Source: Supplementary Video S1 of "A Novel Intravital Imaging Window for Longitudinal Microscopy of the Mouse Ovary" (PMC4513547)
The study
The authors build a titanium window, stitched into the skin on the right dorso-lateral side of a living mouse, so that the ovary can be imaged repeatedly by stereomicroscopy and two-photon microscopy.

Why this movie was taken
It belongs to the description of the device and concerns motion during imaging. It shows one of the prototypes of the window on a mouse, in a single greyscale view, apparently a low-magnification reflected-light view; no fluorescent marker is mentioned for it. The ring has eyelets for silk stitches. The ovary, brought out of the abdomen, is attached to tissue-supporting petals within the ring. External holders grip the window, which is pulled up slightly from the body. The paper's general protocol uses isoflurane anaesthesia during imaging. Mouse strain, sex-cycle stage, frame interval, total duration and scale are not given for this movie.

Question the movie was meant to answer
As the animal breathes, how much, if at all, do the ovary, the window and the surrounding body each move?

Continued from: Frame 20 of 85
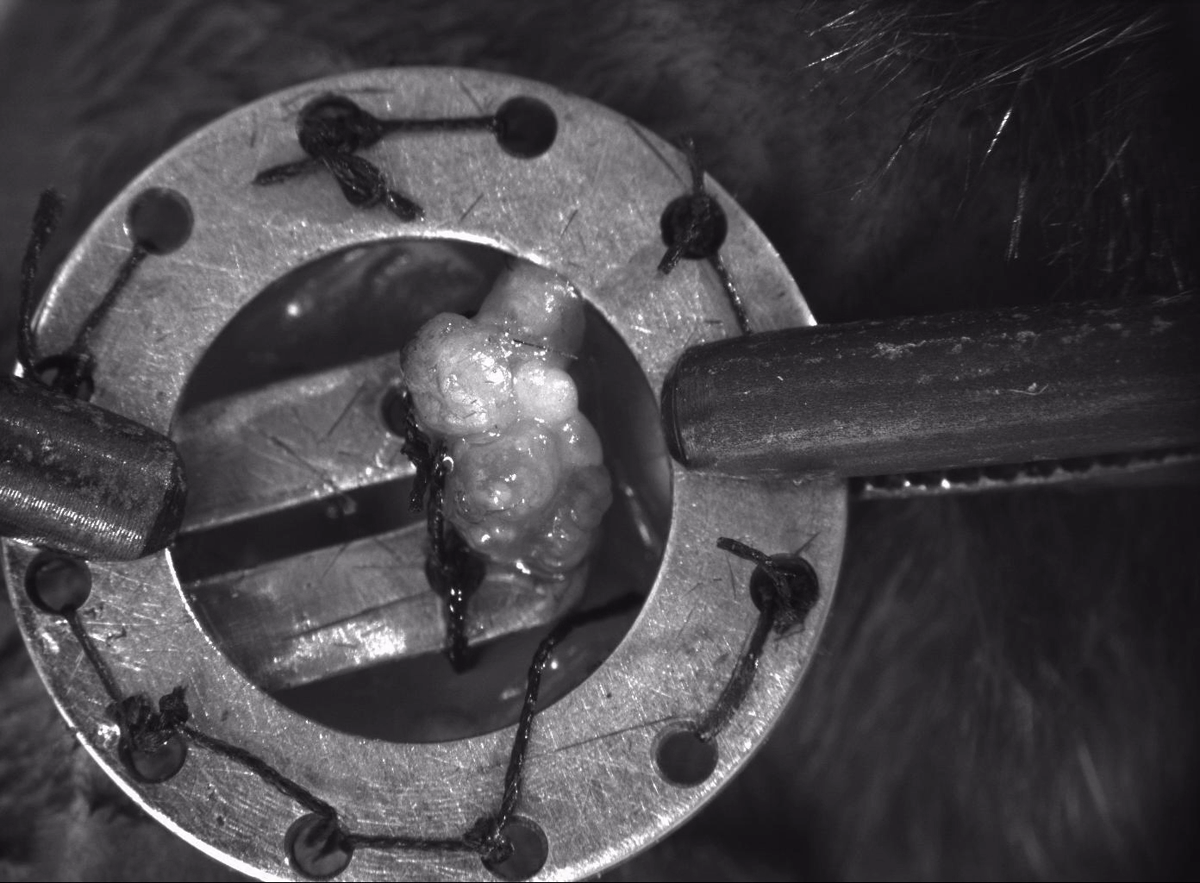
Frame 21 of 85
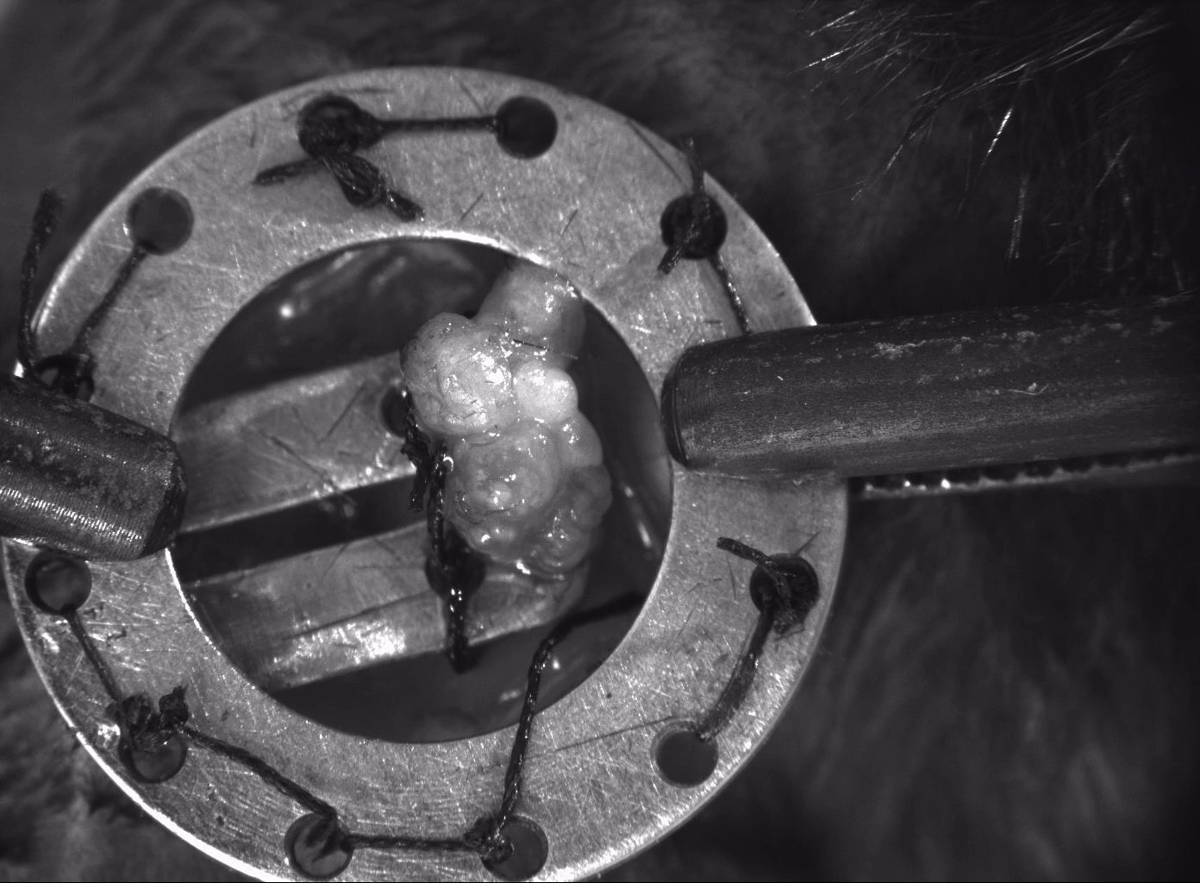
The flank has probably been displaced by another breath, only one frame after settling, and the tissue beneath the window has shifted back with it while the ovary stays still. The fur below the longer holder is blurred and displaced again. The deep glint beside the ovary slides away from it, reversing its last step, and the pale streaks near the ring edge and the reflection between the petals change shape again. A surface that moves one way and then back fits viscera or body wall pushed and released by the diaphragm better than steady drift or drying.

The glint on the ovary's far side again hardly moves, so motion under the window remains uneven. The ovarian lobes, their highlights and the tissue passing under the ring keep their positions, with no visible tug through the pedicle. This displacement follows the last by two frames where the previous gap was three; a steady breath of about two and a half frames, sampled once per frame, would give just this mixture, so it does not imply irregular breathing.

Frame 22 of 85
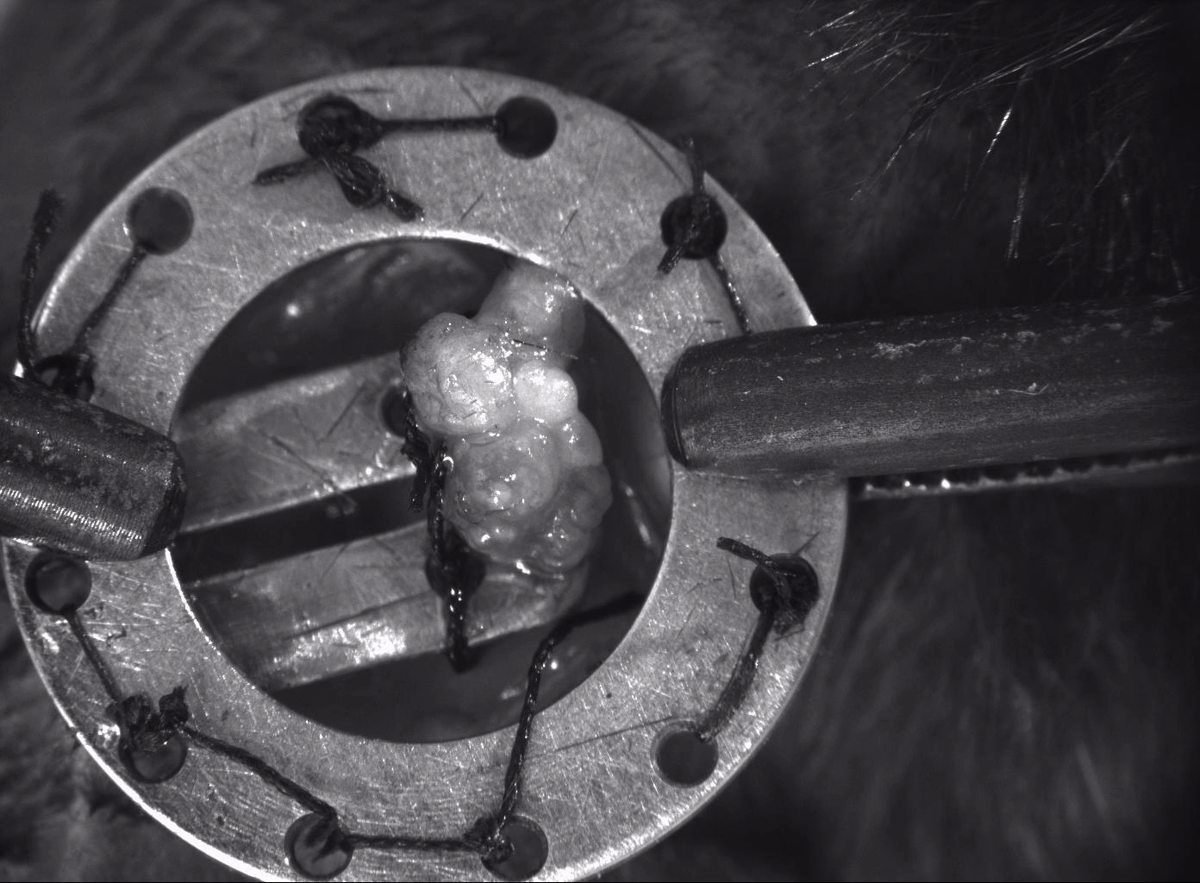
The flank has probably recoiled to rest again, and the wet tissue under the window has returned with it while the ovary again stays still. The fur below the longer holder regains its streaks, and the deep glint beside the ovary slides slightly toward it, as it did at the previous return. Across the last three frames this surface has moved toward the ovary, away and back, each time in step with the flank. That coupling makes a shared push from the viscera, probably driven by the diaphragm, more convincing than either signal alone. A glint exaggerates small tilts of a wet surface, so its slide does not measure how far the tissue travels.

The glint on the ovary's far side stays put, so that tissue may be better braced against the ring or simply tilt less. The ovarian lobes keep their outlines and highlights, and the tissue passing under the ring shows no pull, so any force transmitted through it is too small to displace the ovary visibly here.

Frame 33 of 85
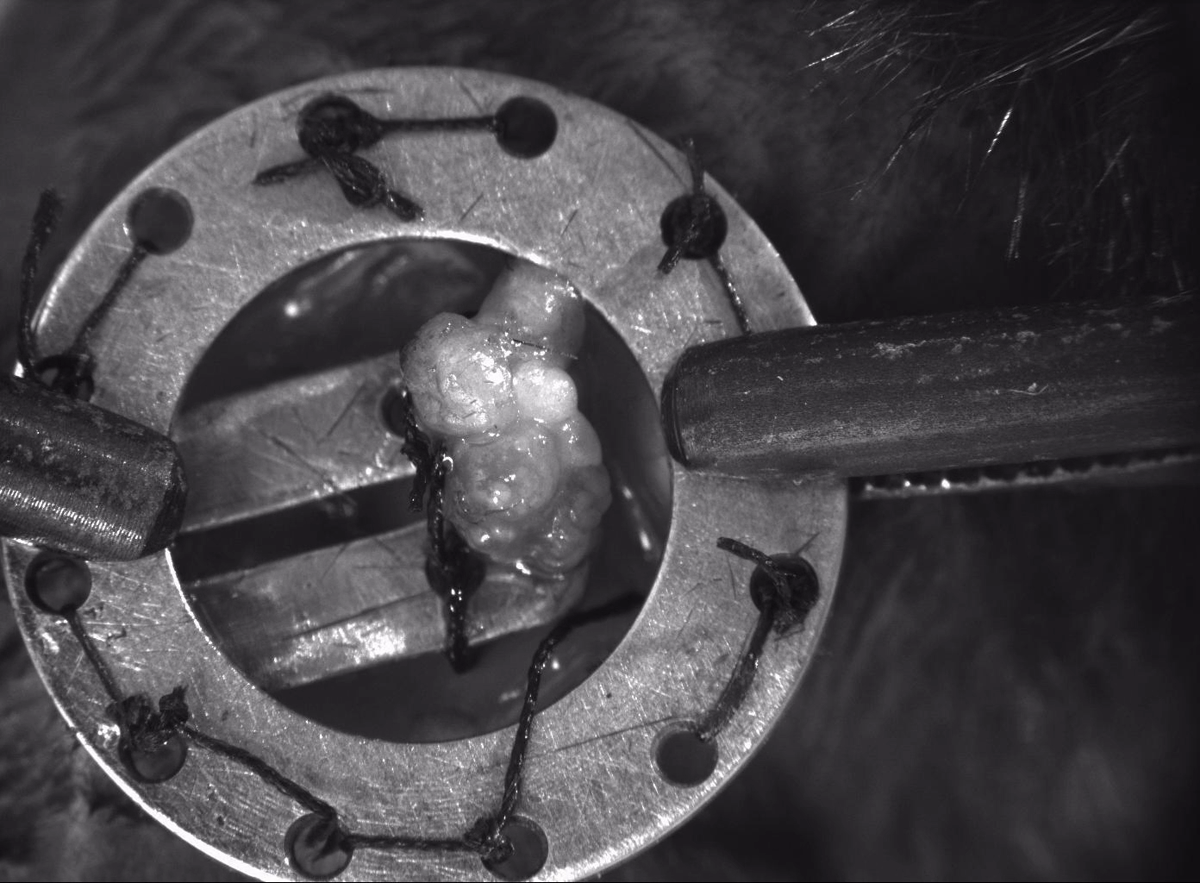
The mouse has probably taken about five breaths by the end of this interval, and the ovary follows none of them. The fur below the longer holder alternates between streaked and blurred every two or three frames and is displaced in the current frame, so breathing has simply continued with no long pause. Under the window, the glint, the pale streaks near the ring edge and the reflection between the petals change with each displacement, as expected if viscera press on the tissue below.

The ovary's slow movement goes on underneath this rhythm. The lobes creep further toward the suture and petals, the outer untied edge more than the tied side, so the lobes also draw slightly together, and the movement is slowing by the end. The ring does not move at all. A shift that ignores each breath and compresses the tissue is more like slow change in muscle tone, or settling on the suture, than motion leaking in from the flank. It is small, about a third of a percent of the ovarian width here.

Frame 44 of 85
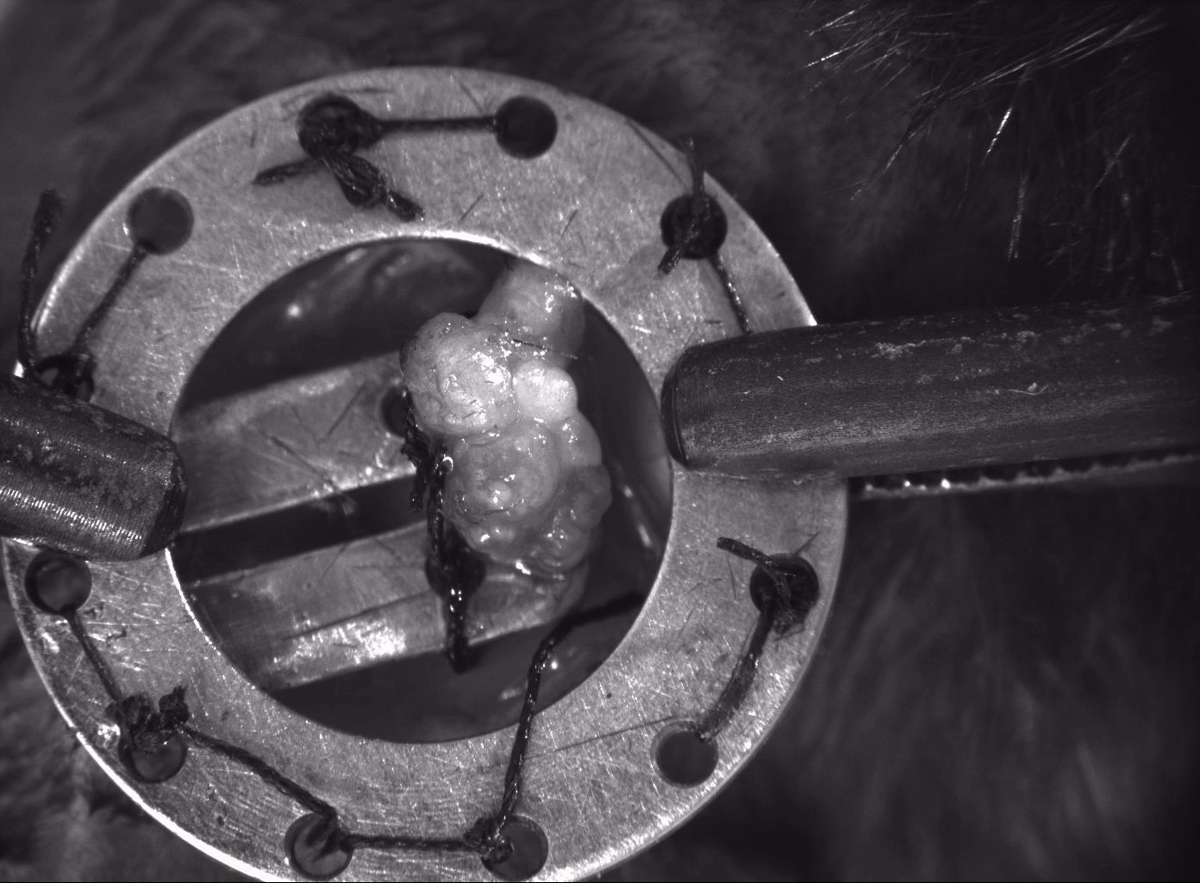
The mouse keeps breathing through this interval, while the ovary has reached the end of its slow inward movement. The fur below the longer holder recovers from the breath at the start, is displaced about three more times, and is near rest in the current frame, so this is not an extended end-expiratory pause. The deep glint beside the ovary slides away with each displacement and returns with each recoil, which supports a common push from the viscera.

The ovarian lobes now hold almost still at their most inward position. Since the first frames the outer edge has moved in by just over one percent of the ovarian width and the tied side by about half as much, so the ovary has narrowed slightly toward its suture. The petals have bent by a trace in the same direction while the ring has not, which suggests that the tissue pulls on its mount. Contraction of ovarian or oviductal smooth muscle would fit, but a plateau is equally what passive settling or drying would give.

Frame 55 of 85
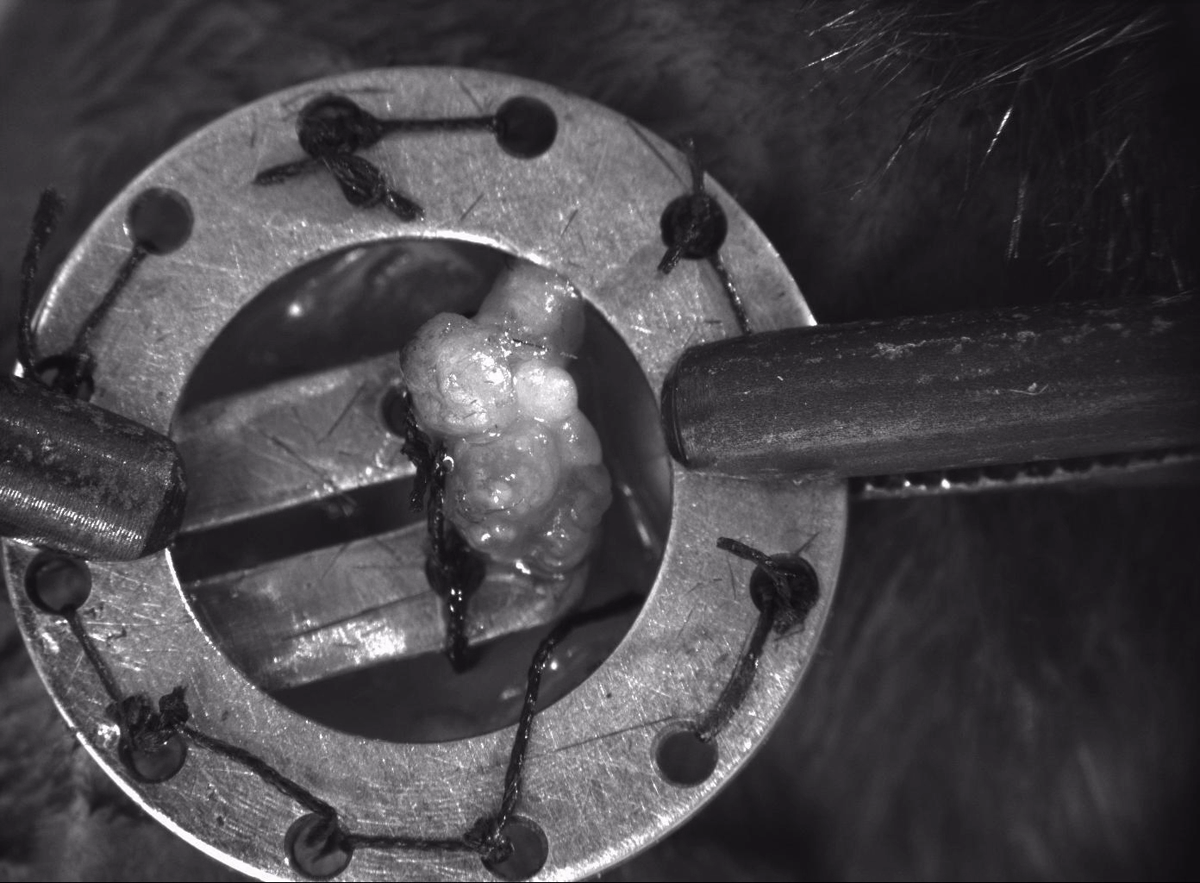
The mouse takes about four more breaths, and by the current frame the flank is probably recoiling from the last of them. The fur below the longer holder is displaced, then streaked again, in quick succession, is strongly blurred one frame before the end and has now partly recovered its streaks. The deep glint beside the ovary keeps moving away with each displacement and back with each recoil, so tissue under the window still shares the respiratory push.

The ovary changes direction in its slow movement. After holding still, its central and outer lobes slide slightly toward the tissue that passes under the ring, and the part beside the suture starts to move outward again. The ring stays fixed and the tissue at the ring edge hardly moves, so this is not the window shifting. It unfolds over some eight frames and several breaths. One-way settling or drying would not reverse; a slow wave of muscle tone in the ovary, its ligaments or the oviduct is more likely, though reflected light cannot say which.

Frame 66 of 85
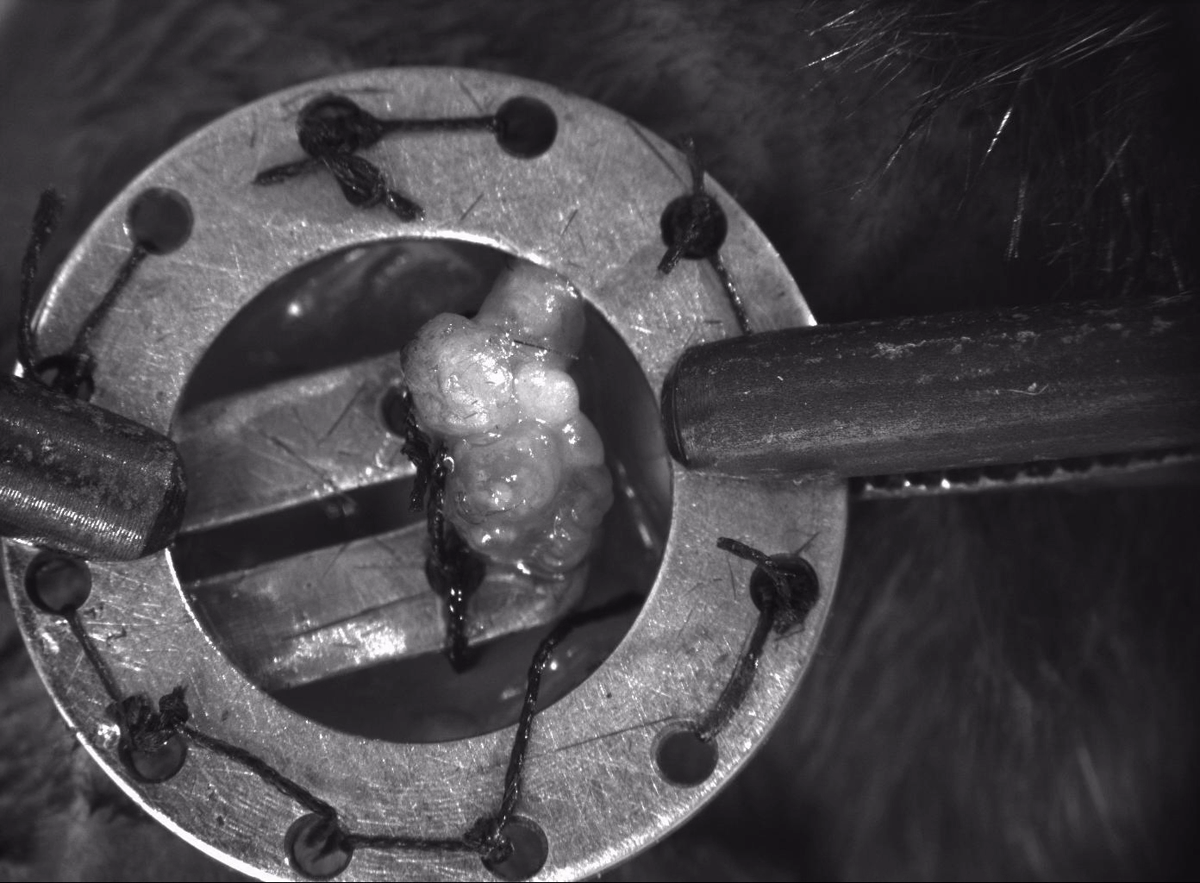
The ovary relaxes outward in this interval, its largest slow movement so far, while the mouse breathes on. Its lobes move away from the suture and petals and back from the ring edge, the outer edge travelling about one percent of the ovarian width, and they end close to where they lay in the first frames. The petals spring back by a trace too, whereas the ring does not move. This recovery makes slippage of the suture or drying of the surface unlikely, since neither would undo itself; slow contraction and relaxation of smooth muscle in the ovary, its ligaments or the oviduct is a better guess. The movement spans several breaths, so it is not respiratory leakage.

The flank fur below the longer holder is displaced about three times here and is streaked in the current frame, with the deep glint moving in step. None of these quick swings shows in the ovarian outline. The mount therefore probably shields the ovary from breathing, but it cannot stop movement that the tissue generates itself.

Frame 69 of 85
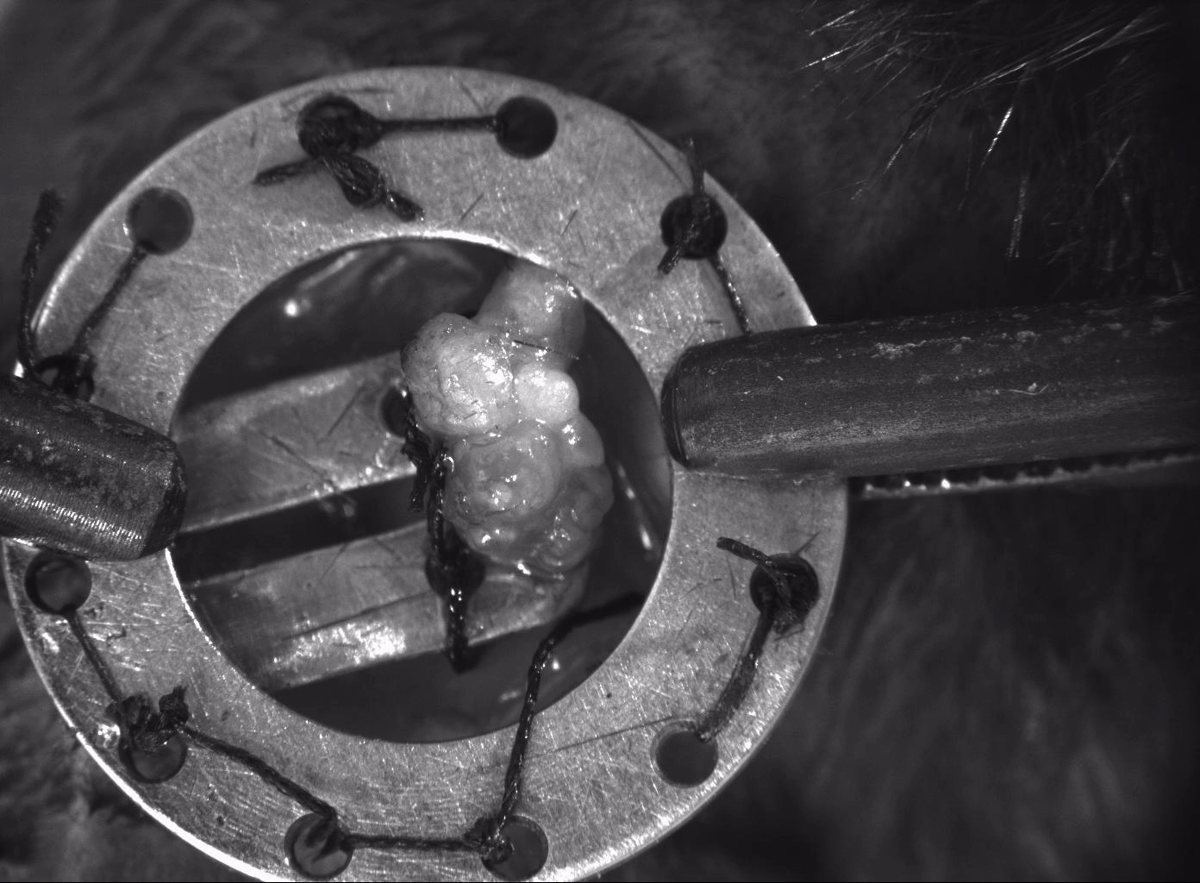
The mouse has probably taken two breaths in three frames, and the ovary follows neither. The fur below the longer holder is blurred and displaced in the first frame after the last view, streaked in the next, and displaced again in the current one. The two displacements are separate breaths, not one held state, and their two-frame spacing matches the quicker of the gaps seen before.

Under the window, the deep glint beside the ovary slides away, returns and slides away again in the same steps, and the reflection between the petals changes shape with them. Flank and deep tissue therefore still share a push, probably from viscera moved by the diaphragm, while glints on the ovary's far side shift far less.

The ovarian lobes have finished their slow outward relaxation and keep their outlines, highlights and contact with the suture. The tissue passing under the ring shows no pull, so the petals and held ring probably still bear the ovary while softer tissue yields.

